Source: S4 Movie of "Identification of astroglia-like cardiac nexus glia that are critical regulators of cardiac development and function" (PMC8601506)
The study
The authors study cells in the zebrafish heart that express gfap, a gene typical of astroglia. They remove these cells with a laser, a drug or a mutation, and examine heart development and beating.

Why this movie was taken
It belongs to a set in which gfap+ cells were laser-ablated in one region of the heart. Here the target was the outflow tract (bulbus arteriosus) of an otherwise wild-type larva. According to the methods, Tg(gfap:nucGFP) larvae, whose gfap+ nuclei carry GFP, were ablated at 5 days postfertilization and filmed at 6 days, unanaesthetised, mounted ventrally in agar. This is a single bright-field grey-scale view; no fluorescence is shown, so the ablated cells cannot be identified. The stated capture is 30 frames per second, and the methods describe 1-minute recordings. The file has 3602 frames, only about 448 distinct, so playback timing is uncertain. No clock, scale bar or labels are visible in the frames supplied; chambers are not marked.

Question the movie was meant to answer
How does the heart beat, in rate and rhythm, after gfap+ cells in the outflow tract are ablated?

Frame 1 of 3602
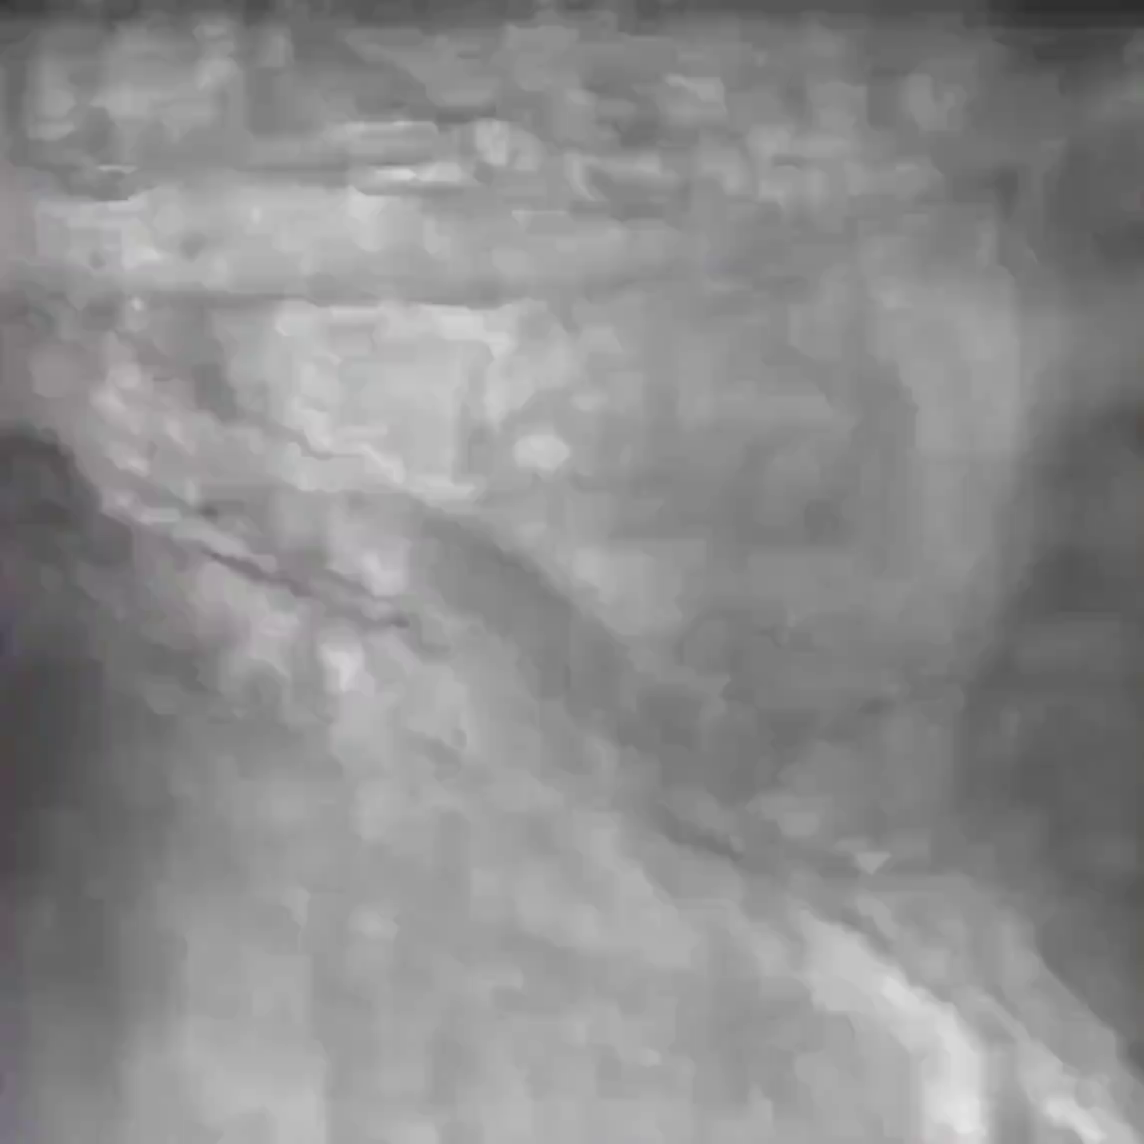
At 6 days, the larval zebrafish heart is a working pump in series: venous blood enters the atrium, passes the atrioventricular valve into the muscular ventricle, and leaves through the bulbus arteriosus, an elastic outflow chamber that swells with each ejection and recoils to smooth flow toward the gills. From other work, pacemaker cells at the venous inlet start each beat (PMC8919049). The impulse crosses the atrium, is delayed at the atrioventricular canal, then sweeps the ventricle, about three to four times a second near 28 °C in embryos and larvae (PMC7005164, PMC8771564), with autonomic nerves beginning to tune the rate.

The experiment asks whether gfap+, astroglia-like cells at the outflow end influence that rhythm. They were ablated a day earlier, so any effect here would be a lasting one rather than the immediate laser injury. The bulbus lies downstream of the pacemaker, so a change in rate would probably require signalling through nerves or other cells rather than direct loss of pacemaker tissue.

The heart lies within translucent ventral tissue, where a bright-edged compartment beside a broader rounded region probably includes cardiac chambers, though their identities are uncertain. One still cannot show whether they are filling or contracting, and bright-field contrast cannot confirm which cells were lost. Rate and rhythm must come from wall movement in later frames.

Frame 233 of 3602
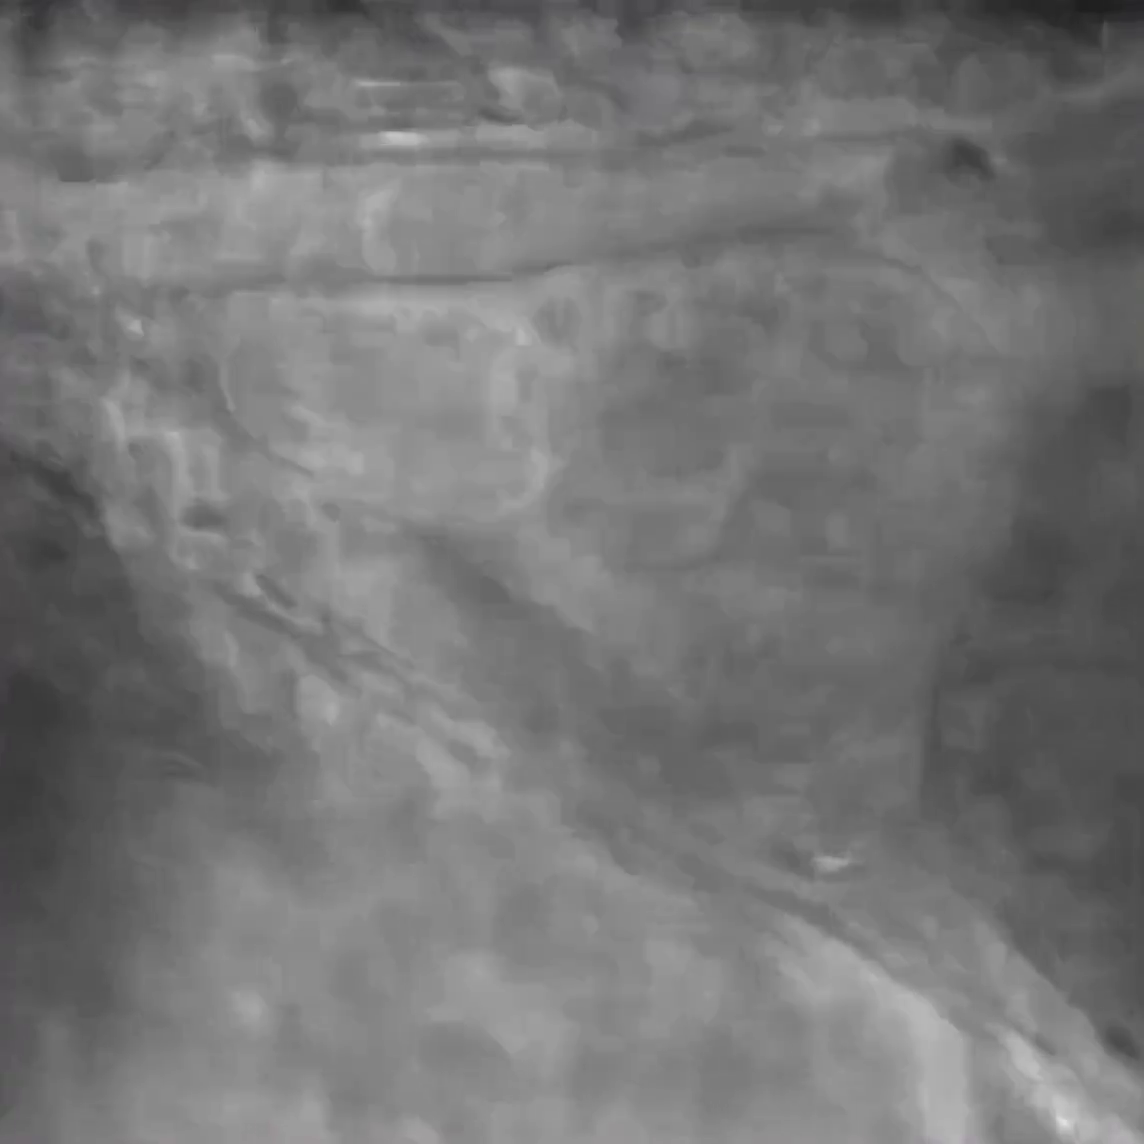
The heart beats about three times a second through these first four seconds, if the file plays in real time, giving eleven or twelve beats. A repeat near 5.6 per second would fit the images equally well but exceeds rates reported even for warmed zebrafish embryos (PMC7005164). The bright-edged compartment starts compact and squared, then its far end, away from the broader chamber, rounds outward; by now it is again a full, smoothly outlined sac. The broader neighbouring chamber also remodels: the pale rim along its outer side is wide early, then gives way to a thin arched outline, as if its wall has moved out toward the pericardial boundary during filling.

These changes fit chambers that fill and empty by turns. If the broader chamber is the ventricle, the smaller one could be the bulbus stretched by ejected blood, but an atrium is not excluded. The heart is therefore contractile a day after ablation, with no arrest and no gap between beats.

The surrounding tissue is not still: the body wall and the folds beside the yolk shift and return repeatedly, apart from the heartbeat. This larva is unanaesthetised, so jaw, gill or fin movement is a plausible cause.

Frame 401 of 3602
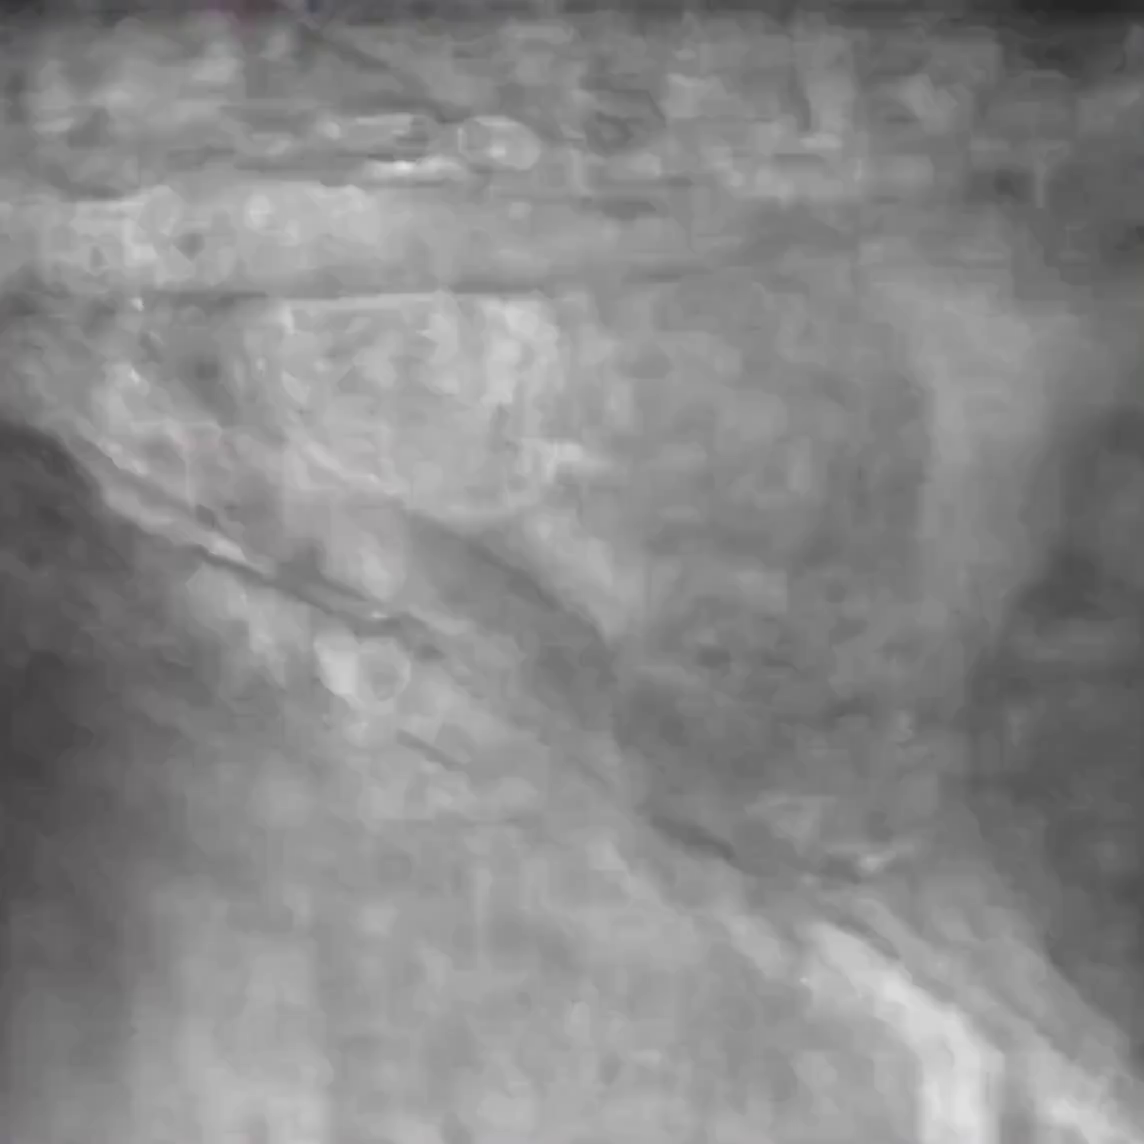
The heart keeps cycling through filling and emptying, about eight times in under three seconds if the file plays in real time, at the same pace of roughly three beats per second. The broader chamber's outer wall has pulled inward since the last note: the thin arched outline is gone and a wide pale gap separates the chamber from the pericardial boundary. That gap widens and narrows repeatedly over this stretch, so the myocardium is contracting and relaxing, not slowly shrinking.

The smaller compartment is now shorter, with its far end drawn in and its interior more textured. Both compartments were full at the last note and both are smaller now, so my description of filling "by turns" was too simple. An elastic bulbus that stretches early and starts to drain before ventricular ejection ends could look like this, but so could an atrium caught at another phase, so chamber identity remains open. The body wall is displaced in this view too, which may shorten the compartment's apparent outline.

No contraction is missing within this stretch, so the rhythm looks even.

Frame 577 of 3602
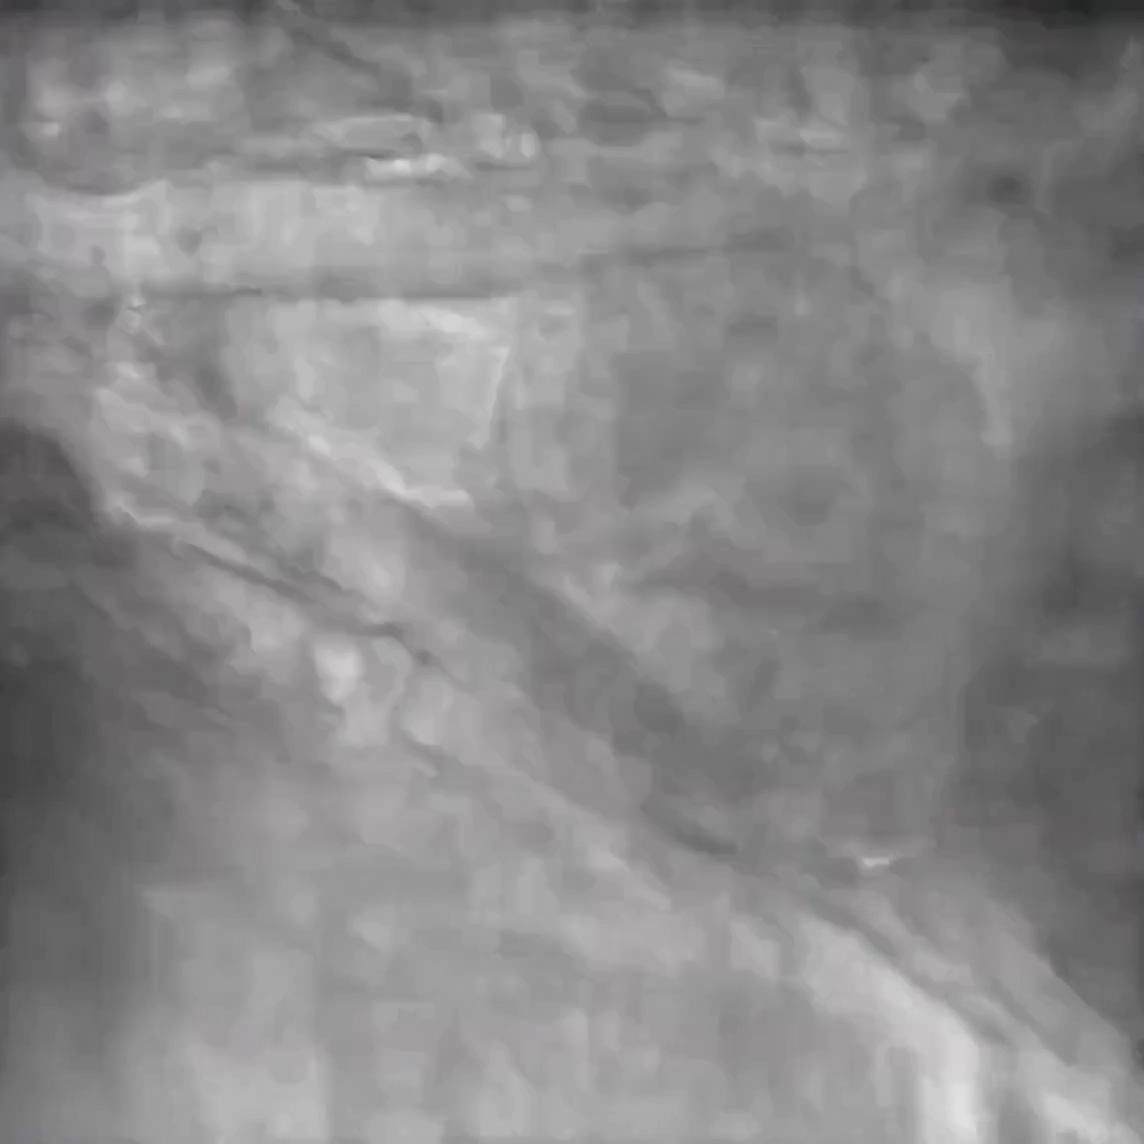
The heart has moved from an emptied to a filled broader chamber. Its outer wall has relaxed outward, narrowing the wide pale gap, while the smaller compartment has shrunk from a rounded sac to a compact wedge with a straight edge facing its neighbour. The pairing recurs: the smaller compartment bulges when the broader one is drawn in, and is compact when the broader one is full. That suggests linked pumping rather than independent twitching.

The broader chamber is probably the ventricle. The smaller one tapers away from it, as a bulbus leading into the ventral aorta would, stretching with ejected blood and recoiling as the ventricle refills. An atrium filling during ventricular contraction could show the same opposition.

The heart also returns to nearly the same emptied shape from beat to beat, so contraction is repeatable and mechanical coupling persists a day after ablation. About nine beats fit in these three seconds, again close to three per second. The ventricle appears to stay full for nearly half a second late on, but the body wall and yolk are frozen as well, so this is a stalled image and not a cardiac pause.

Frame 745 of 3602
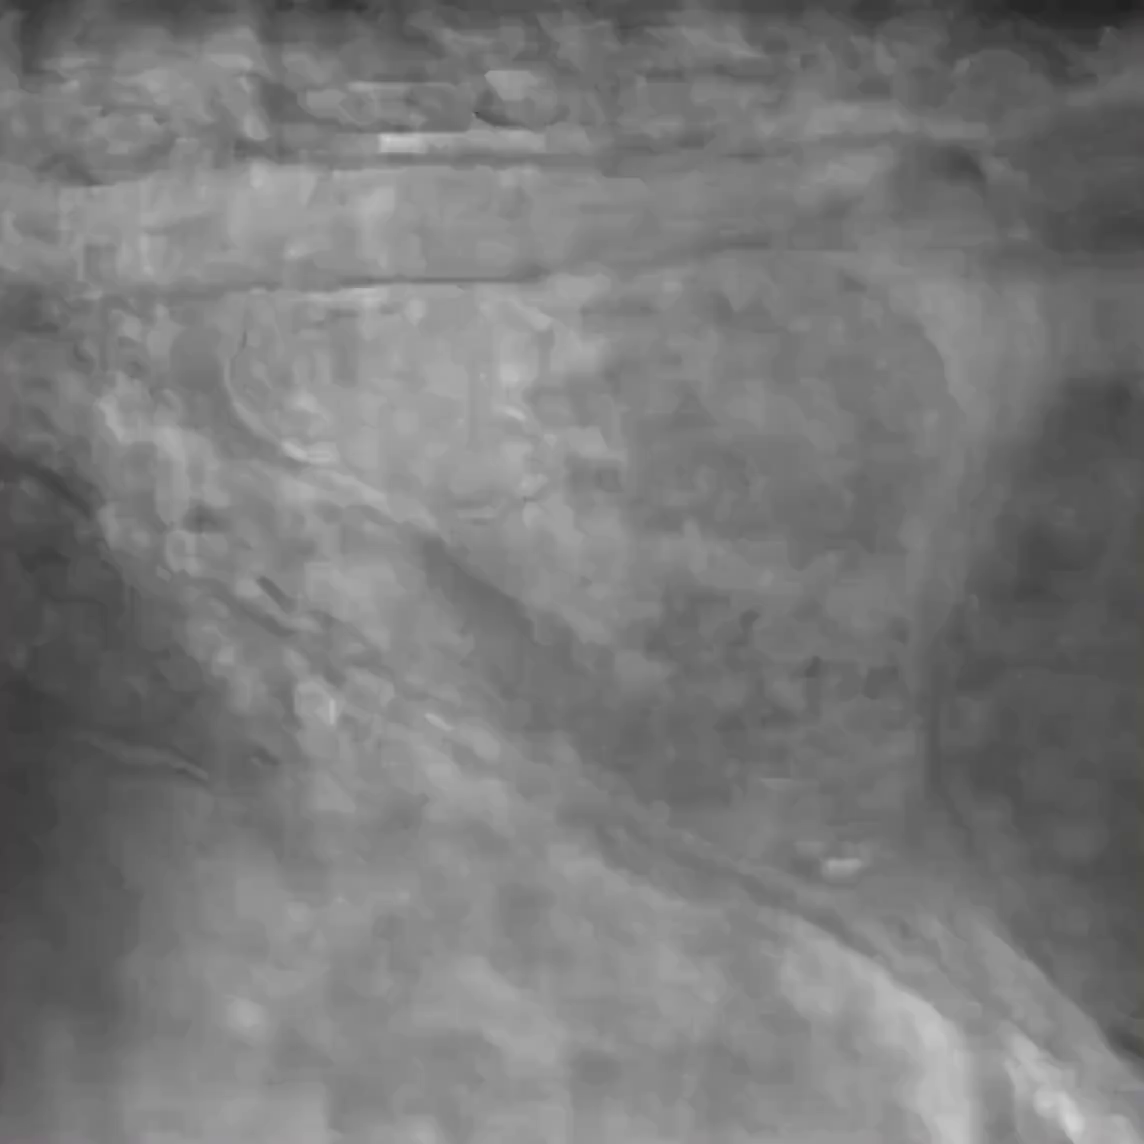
The heart completes about eight pumping cycles here, close to three per second, and the smaller compartment fills and recoils each time. It is compact at first, distends to a rounded sac, shrinks back to a wedge with a straight edge, then distends again by now, with the broader chamber's outer wall drawn in behind a wide pale gap. The return to nearly the same shapes indicates repeatable contraction.

At one distension, however, the broader chamber was also full, its thin arched wall near the pericardial boundary, so the strict opposition I described last time was too simple and a phase lag is likelier. If this is ventricle and bulbus, the bulbus begins stretching early in ejection and remains stretched as the ventricle empties. An atrium is still possible.

Tissue flanking the smaller compartment is pushed outward when it swells, probably passively, and settles back between. Pulsatile function persists a day after ablation, and the beats stay on the schedule set earlier, apart from a few moments when the whole image is briefly repeated.

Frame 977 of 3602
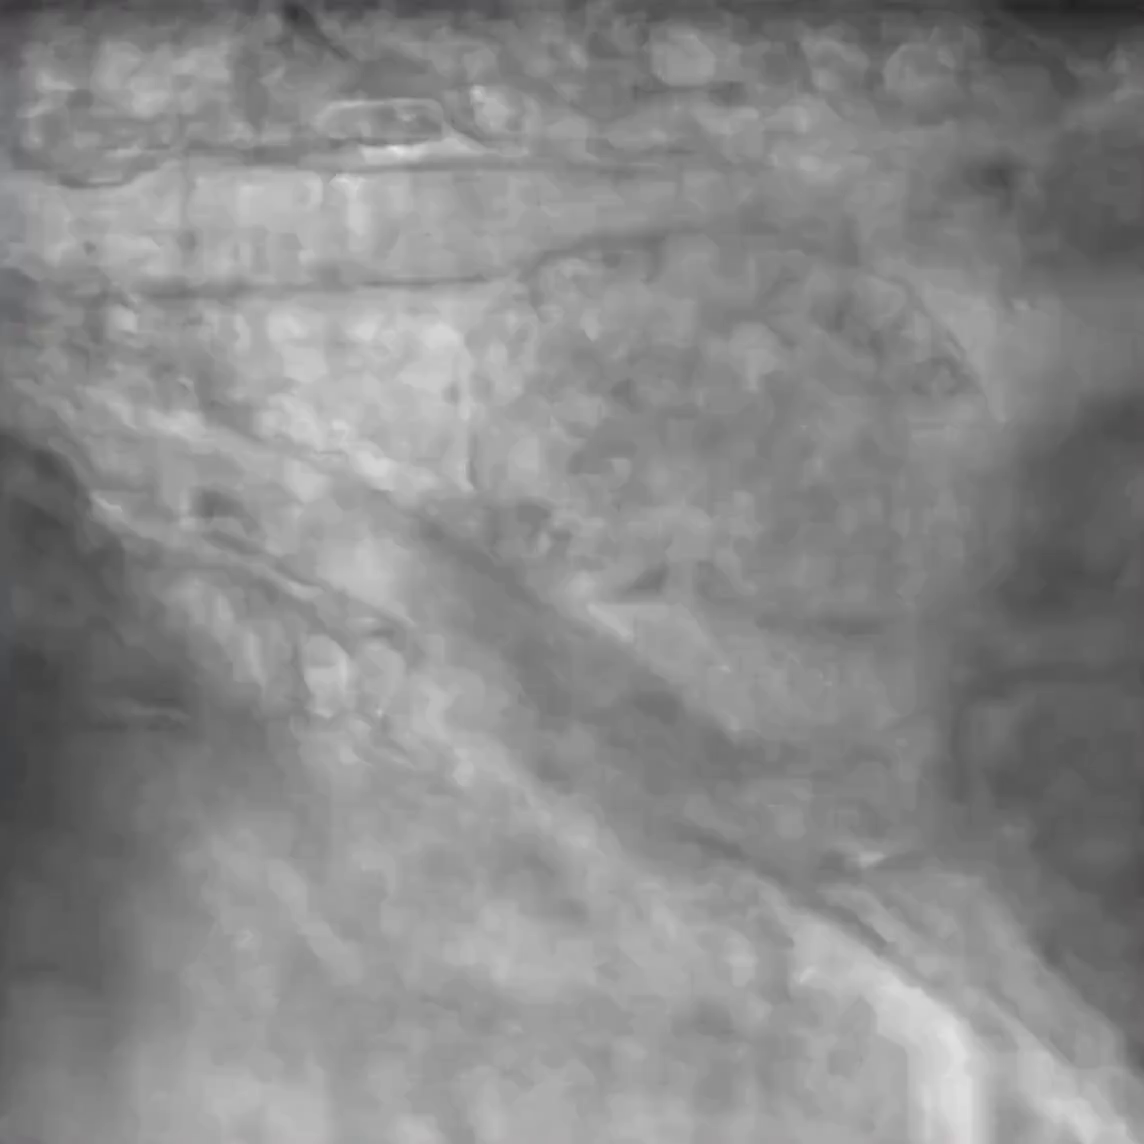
The heart ends this interval probably near the end of ventricular filling, and a third participant now clarifies the circuit. The broader chamber is full and rounded, with its arched outer wall near the pericardium and a distinct border on the side toward the yolk. The tissue beyond that border has turned from dark and mottled to pale. That mottled region is probably the blood-filled atrium: it is dark when the broader chamber is drawn in, and pales each time the smaller compartment is a compact wedge.

An atrium emptying into a filling ventricle while the bulbus has recoiled would explain this combination, and it weakens my earlier alternative that the smaller compartment is the atrium. The paling repeats with every beat, so focus alone is an unlikely cause, though overlapping tissue could contribute.

The smaller compartment also distends while the ventricular wall is still outward, supporting a phase lag, perhaps early ejection. Coordinated pumping therefore persists a day after ablation. Eleven or twelve beats pass in these four seconds, about three per second, with no missing contraction.

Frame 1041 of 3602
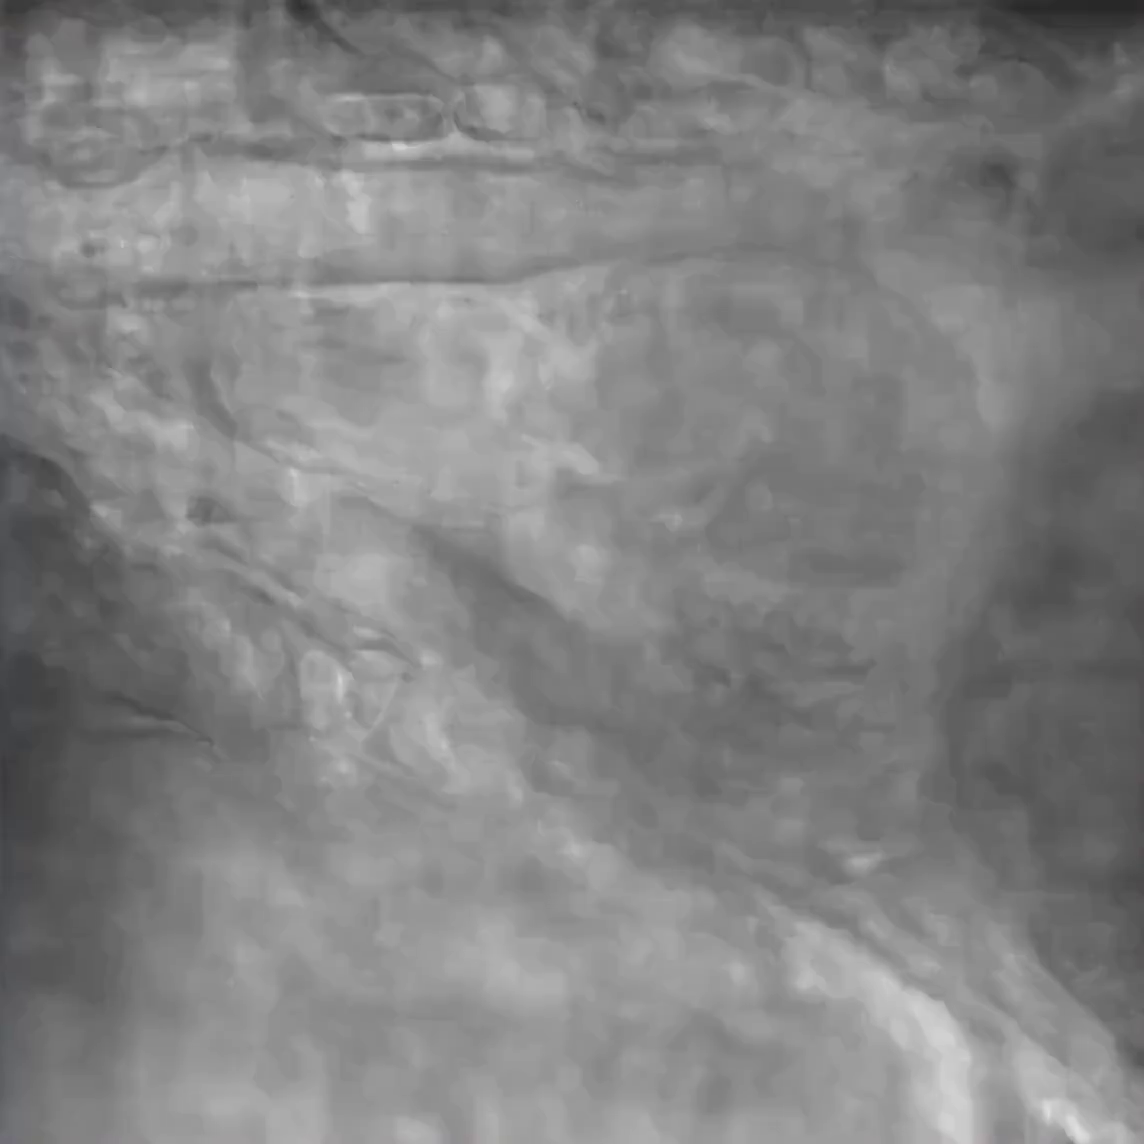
The heart fits about three beats into this interval, emptying and refilling each time. The ventricle starts full. Its outer wall then pulls inward behind a wide pale gap, returns to the arched filled shape, and draws in again. As it empties, the probable bulbus swells from a straight-edged wedge into the round-ended sac seen now, consistent with elastic tissue stretched by ejected blood.

The probable atrium runs opposite to the ventricle: the tissue on the yolk side is pale when the ventricle is full and dark and mottled when it has emptied. Because this swing repeats beat after beat, it is more likely blood refilling the atrium during ventricular contraction than a focus change.

If the file spans one minute, this is about one second, so the rate remains near three beats per second, within the range reported for zebrafish embryos and larvae. An early unchanged stretch is repeated images, not a cardiac pause: the body wall freezes with the heart, and the next beats arrive on schedule.

